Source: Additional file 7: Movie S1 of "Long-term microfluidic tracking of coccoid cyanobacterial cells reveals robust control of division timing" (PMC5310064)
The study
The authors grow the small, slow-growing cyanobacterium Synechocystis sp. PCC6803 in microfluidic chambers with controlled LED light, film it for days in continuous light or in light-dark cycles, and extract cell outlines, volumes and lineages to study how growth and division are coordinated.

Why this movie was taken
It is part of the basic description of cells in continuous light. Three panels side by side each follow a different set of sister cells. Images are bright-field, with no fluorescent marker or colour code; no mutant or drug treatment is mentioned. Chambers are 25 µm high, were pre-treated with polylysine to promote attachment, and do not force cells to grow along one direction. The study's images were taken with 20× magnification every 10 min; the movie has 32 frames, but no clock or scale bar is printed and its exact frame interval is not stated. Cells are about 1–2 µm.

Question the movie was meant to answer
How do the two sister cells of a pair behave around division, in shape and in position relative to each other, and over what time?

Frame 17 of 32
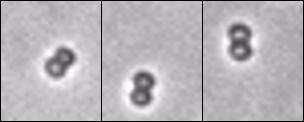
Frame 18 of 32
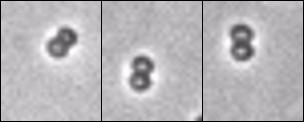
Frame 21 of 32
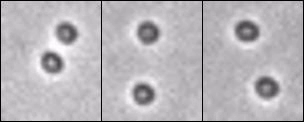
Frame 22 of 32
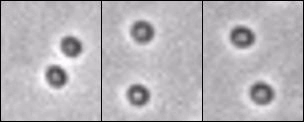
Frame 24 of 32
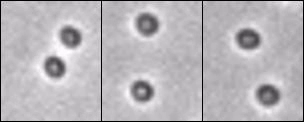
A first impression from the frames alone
One-sided leap of about two cell widths after very different preludes. Seen: in one step the middle and right sisters go from touching or joined to about two and a half cell widths apart. Measured against the edge neighbour, one sister does all the moving. The right pair gives warning, with a deeper waist and wider spacing over frames 19-20. The middle pair gives none, and its spacing is flat to frame 20. Cell size shows no obvious jump across the step, which argues against a long hidden time cut. Established: wall growth in this slow bacterium cannot move a cell this far in one interval, and type IV pili can move Synechocystis in jerks. Inference: the last link breaks and one badly attached cell is carried or pulled away. The middle pair suggests release need not follow visible constriction, so septum closure and physical parting may be uncoupled.

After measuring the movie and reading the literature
Sister cells part suddenly; one does the moving
After dividing, two of three filmed pairs of a round cyanobacterium jumped to about two and a half cell widths apart between two pictures, with one sister staying nearly in place; the authors already report this parting, though not that it is one-sided.

What could not be tested comes first: nothing in these films reports flow, pili or septum closure, and frames in the study are 10 min apart. Any cause is therefore inference.

Synechocystis is a round cyanobacterium whose daughters can stay side by side for hours after they look divided. In this film 2 of 3 pairs part in one step. The middle pair sits at about 16 px spacing until frame 20 and is 61.5 px apart in frame 21. The right pair lengthens and narrows for two frames and is then 59.7 px apart. A cell is about 23 px wide, so the leap is real.

Is it one-sided? Background texture and edge neighbours place the lower middle sister and the upper right sister near where they were, with the others displaced by about 46 and 41 px. The texture match is weak at that step, and a stricter version agreed for the middle pair but failed for the right. In Movie S3, 2 of 2 light-half doublet partings checked by eye are likewise abrupt and one-sided. That makes 4 of 4 with a fixed reference. Other events weaken the pattern: Movie S2 parts slowly, with its landmark drifting relative to the apparently still cell, and Movie S4 has no landmark.

A hidden time cut is unlikely for the middle pair, because its later sisters overlaid at the earlier spacing reproduce the frame-20 area and length, though not exactly the waist. For the right pair size cannot decide.

The simplest account is that divided sisters lose their last contact and the looser one crawls away and grips again. The right pair's fixed distance for 12 frames fits this; the continued creep of the other two fits it less well. Passive carriage is not excluded.

The reader's stronger idea, that parting is uncoupled from constriction, fails here. The middle pair is waisted in all 20 frames before the leap. A two-frame prelude can easily be missed at this frame rate, and tilt in depth, plain in the left pair's first frames, could hide one.

The source paper already reports the parting: a few microns in 10-20 min, mainly in isolated doublets, citing this movie. Figures 1-3 and Figure S5 add no kinetics; Figs 4-5 and most supplements were not opened. Fast separation in other bacteria is only a loose analogue. What is left is a small detail, one-sidedness in a handful of events.

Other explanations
1. Passive carriage by residual flow, valve leakage or Brownian motion, then re-sticking: about 25%. For: single steps to arbitrary distances; Methods say polylysine adsorption is probably reduced on PDMS. Against: most S3-light neighbours stay still and directions differ. No tracer, so not excluded.
2. Mechanical snap of the last wall link as the main driver: about 10%. For: sudden release, and the right pair opens before it leaps. Against: about 40 px of travel in water is much more than contact-scale opening (inference); Gram-negative cocci tested elsewhere part gradually. It could still trigger release.
3. Slow growth, secretion or surface-driven pushing as the main driver: about 7%. For: continued creep in middle and left pairs and slow S2 parting. Against: cannot give a one-frame leap.
4. Missing frames, crop change or mistracking: about 3%. Against: landmarks keep their place relative to one sister, and middle-pair size matches across the step. For: size cannot test it in the right pair.
Separate point: tilt in depth (the left pair starts standing on end, frames 1-3) could hide a prelude in the middle pair, but cannot make a 46-px displacement.

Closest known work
PMC5310064 (opened; source): nearest known. Same event, same movie, 10-20 min, a few microns. Left as new: only that one sister does most of the moving in the few events with a reference, and that warning varies.
PMC4999543 (opened, passages): millisecond daughter separation in Staphylococcus, Macrococcus and Actinobacteria, gradual in the Gram-negative cocci tested; sudden parting in common, but hinged, much faster, and no cyanobacterium in the passages read.
PMC3763999 (opened, passages): Synechocystis cells move in an approximately random walk over surfaces, depending on secreted material; same motility, not tied to division in the passages read.
PMC7076178, PMC8609350, PMC5340875 (abstracts in search results only, not opened): pili and phototaxis in Synechocystis; no parting of sisters in the text shown.

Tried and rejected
Withdrawn from the first draft: 'one-sided parting in 3 of 3 other movies'. In S2 the landmark drifts with respect to the cell I had called still, and S4 has no landmark; some S3 events were not sister doublets. Raw positions in S1 (jitter up to about 20 px). Strict stack registration failed for the right pair and was inconclusive for the left. Growth as a clock: roughly consistent with 10-min frames, too noisy for the right pair. Automatic split counting in S3 mostly returned threshold flicker of one touching pair. S2 outline tracking caught few frames; the watershed replacement mis-segments some (91, 105).

